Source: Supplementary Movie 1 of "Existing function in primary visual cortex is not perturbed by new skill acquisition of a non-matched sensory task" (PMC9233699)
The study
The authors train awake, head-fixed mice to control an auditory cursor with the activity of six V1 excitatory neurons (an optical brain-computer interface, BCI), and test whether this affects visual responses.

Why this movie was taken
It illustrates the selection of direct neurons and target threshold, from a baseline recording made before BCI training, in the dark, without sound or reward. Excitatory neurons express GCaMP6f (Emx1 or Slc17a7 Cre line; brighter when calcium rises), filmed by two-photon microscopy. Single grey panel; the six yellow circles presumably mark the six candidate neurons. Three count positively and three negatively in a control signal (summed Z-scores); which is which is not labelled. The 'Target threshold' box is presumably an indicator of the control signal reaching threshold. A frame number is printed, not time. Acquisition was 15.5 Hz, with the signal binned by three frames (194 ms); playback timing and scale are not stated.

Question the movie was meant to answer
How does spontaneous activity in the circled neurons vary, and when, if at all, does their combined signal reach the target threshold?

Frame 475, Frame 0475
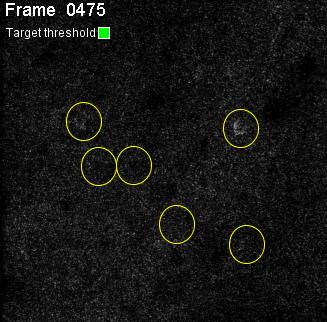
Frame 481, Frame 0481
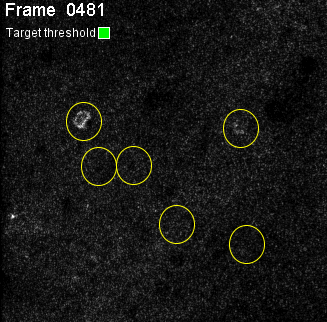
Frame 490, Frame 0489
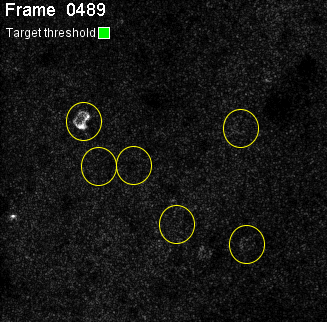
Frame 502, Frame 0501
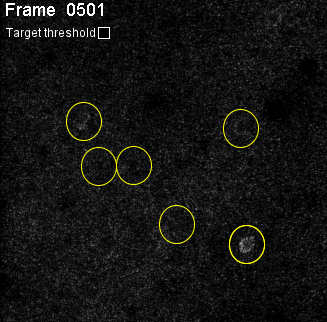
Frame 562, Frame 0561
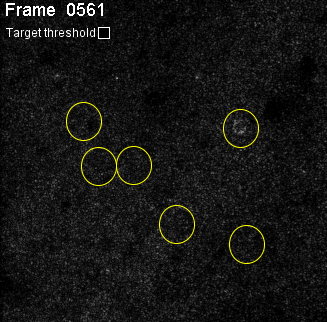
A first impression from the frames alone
Target crossings ride on brief local co-activation events rather than on the chosen neurons alone. Frames: the crossings at 475-493, 563-585 and 853-877 come with many uncircled elements lighting up (about 18-38 at their height by the earlier count, against about one typically). Frame 569 shows several cell bodies active beside both upper candidates. The first crossing (113-117) is much more isolated. Inference: spontaneous success in a six-cell BCI may mostly sample population events. The baseline threshold would then partly measure how often the local network synchronises, and later learning could arise by making such events more frequent instead of by selecting single cells. Established knowledge: spontaneous cortical activity can be correlated through recurrent or arousal-related input. A small axial brain movement could also bring many elements into the plane at once.

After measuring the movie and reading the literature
Larger target hits coincide with local activity bursts
In about one minute of pre-training recording from one mouse, the three largest of five target crossings fell within the only three moments when the whole patch of visual cortex brightened and many other cells lit up, while two weak crossings did not.

What cannot be tested comes first: there is no running, pupil, static-channel or full-baseline data for this clip, so the cause of the bursts and any role in learning are open.

The observation holds. With all six circled cells masked, a spot detector finds a median of 2 bright sites per frame but 17, 28 and 28 at crossings two to four, and the inverted detector finds none. The field brightens 27-33%, nearly everywhere, for under a second if frames are raw 15.5 Hz frames. These are the only three bursts, and each overlaps a crossing. Of the five crossings plotted in Supplementary Fig. 6b, three coincide with bursts against 0.38 expected (p=0.02). The other two, f112 and f898, are the weakest; the movie box does not show f898.

The bursts look neural. Images shift by at most 0.4 pixel, and mostly different sites join each burst, unlike a repeated change of focal plane. Axial motion is disfavoured, not excluded.

The interpretation is partly supported. DP1 and DP3 are the upper circles. Subtracting neuropil strengthens an approximate control signal, so they are recruited beyond background, although negative cell DN2 also responds in one burst. Random six-tile sets from 220 unselected tiles start 27-65% of crossings near bursts against 5-11% when shifted, so bursts favour crossings generally in this field; yet at the lowest threshold most crossings still start elsewhere.

Bursts are not required. In three training clips of the same cells the field changes by 4-7% at the crossing; one clip has a modest, ambiguous rise in spots. Supplementary Fig. 10b shows single positive cells driving six of six example trials in this mouse. Burst and crossing have no fixed order, and DN3 peaks in a quiet field.

The paper already says indirect neurons are likely active at crossings, and 76% correlate with a positive cell in session 1. A reviewer raised general arousal. Fig. 1e's random-six null opposes learning by a general rise in bursts. Locomotion indices are positive in both groups but do not differ, so arousal could still trigger bursts. What is left as new is a baseline example not plotted in what I viewed.

Mouse 3 is EMX1cre with Ai93 and Camk2a-tTA, a genotype prone to interictal-like events, though the authors report none and the rate here, about 0.05 Hz, is lower. This is a modest, mostly expected finding: one mouse, three bursts, about one minute.

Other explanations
1. Arousal or running as the upstream cause (about 40%; compatible with the main explanation). For: brief, field-wide; all 24 direct neurons plotted have positive locomotion indices, mean about 0.3 in both groups (Supplementary Fig. 12a). Against: no DP/DN difference (p=0.751) and session performance does not follow active time (p=0.432). No behaviour record for this clip.
2. Interictal-like events (about 12%). For: mouse 3 is EMX1cre with Ai93 and Camk2a-tTA, the most affected genotype in PMC5604087, where events show in the two-photon field mean. Against: about 0.05 Hz here against about 0.1-0.5 Hz there; unequal durations; authors state none in V1. No LFP or widefield data.
3. Axial movement (about 8%). Against: lateral shift at most 0.4 px; only 4 of 55 sites join two or more bursts, where a repeated plane change should show the same cells. For: texture correlation of non-flashing pixels dips slightly (0.91-0.94 against 0.93-0.95), which uneven neuropil could also cause. Not excluded.
4. Chance overlap (about 3%): p=0.02 on five onsets.
5. Neuropil bleed-through alone (under 5%): a check.
6. Display gain (about 2%): vessels brighten in proportion or slightly more than the field, but discrete cells and later DP1 peaks are not gain.

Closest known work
Nearest: PMC9233699 (source, opened): co-activity of indirect with DP neurons at success in training trials. Left as new: the same seen at 3 of 5 baseline crossings, with a field-wide brightening, in one clip.
PMC5604087 (opened): field-wide aberrant events in the same genotype class; higher rate, no BCI.
PMC8376248 (opened): spontaneous co-active ensembles in awake mouse V1; no BCI.
PMC11066153 (opened): BMI learning goes from global to local engagement; tilt task, electrophysiology, direct and indirect neurons in separate hemispheres.
PMC9509316 (abstract only): direct and indirect population dynamics in BMI learning.

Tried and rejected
- Neuropil as the cause of crossings: correction strengthens them.
- Drift, duplicates, global gain.
- Burst as a requirement: fails at f112 and f898; no field-wide flash at 3 of 3 trial crossings.
- Replay of one ensemble: 10, 11 and 17 of 55 sites took part, 4 in two or more; no clear replay.
- Random-six test on selected sites: biased, replaced by unselected tiles.
- My earlier wording that all three trial crossings lack a burst: narrowed, because Movie 3 has 11 spots after its crossing.
- 'DN3 always independent of bursts': not so; its 489-525 transient overlaps the end of a burst, but its peak at 517 does not.

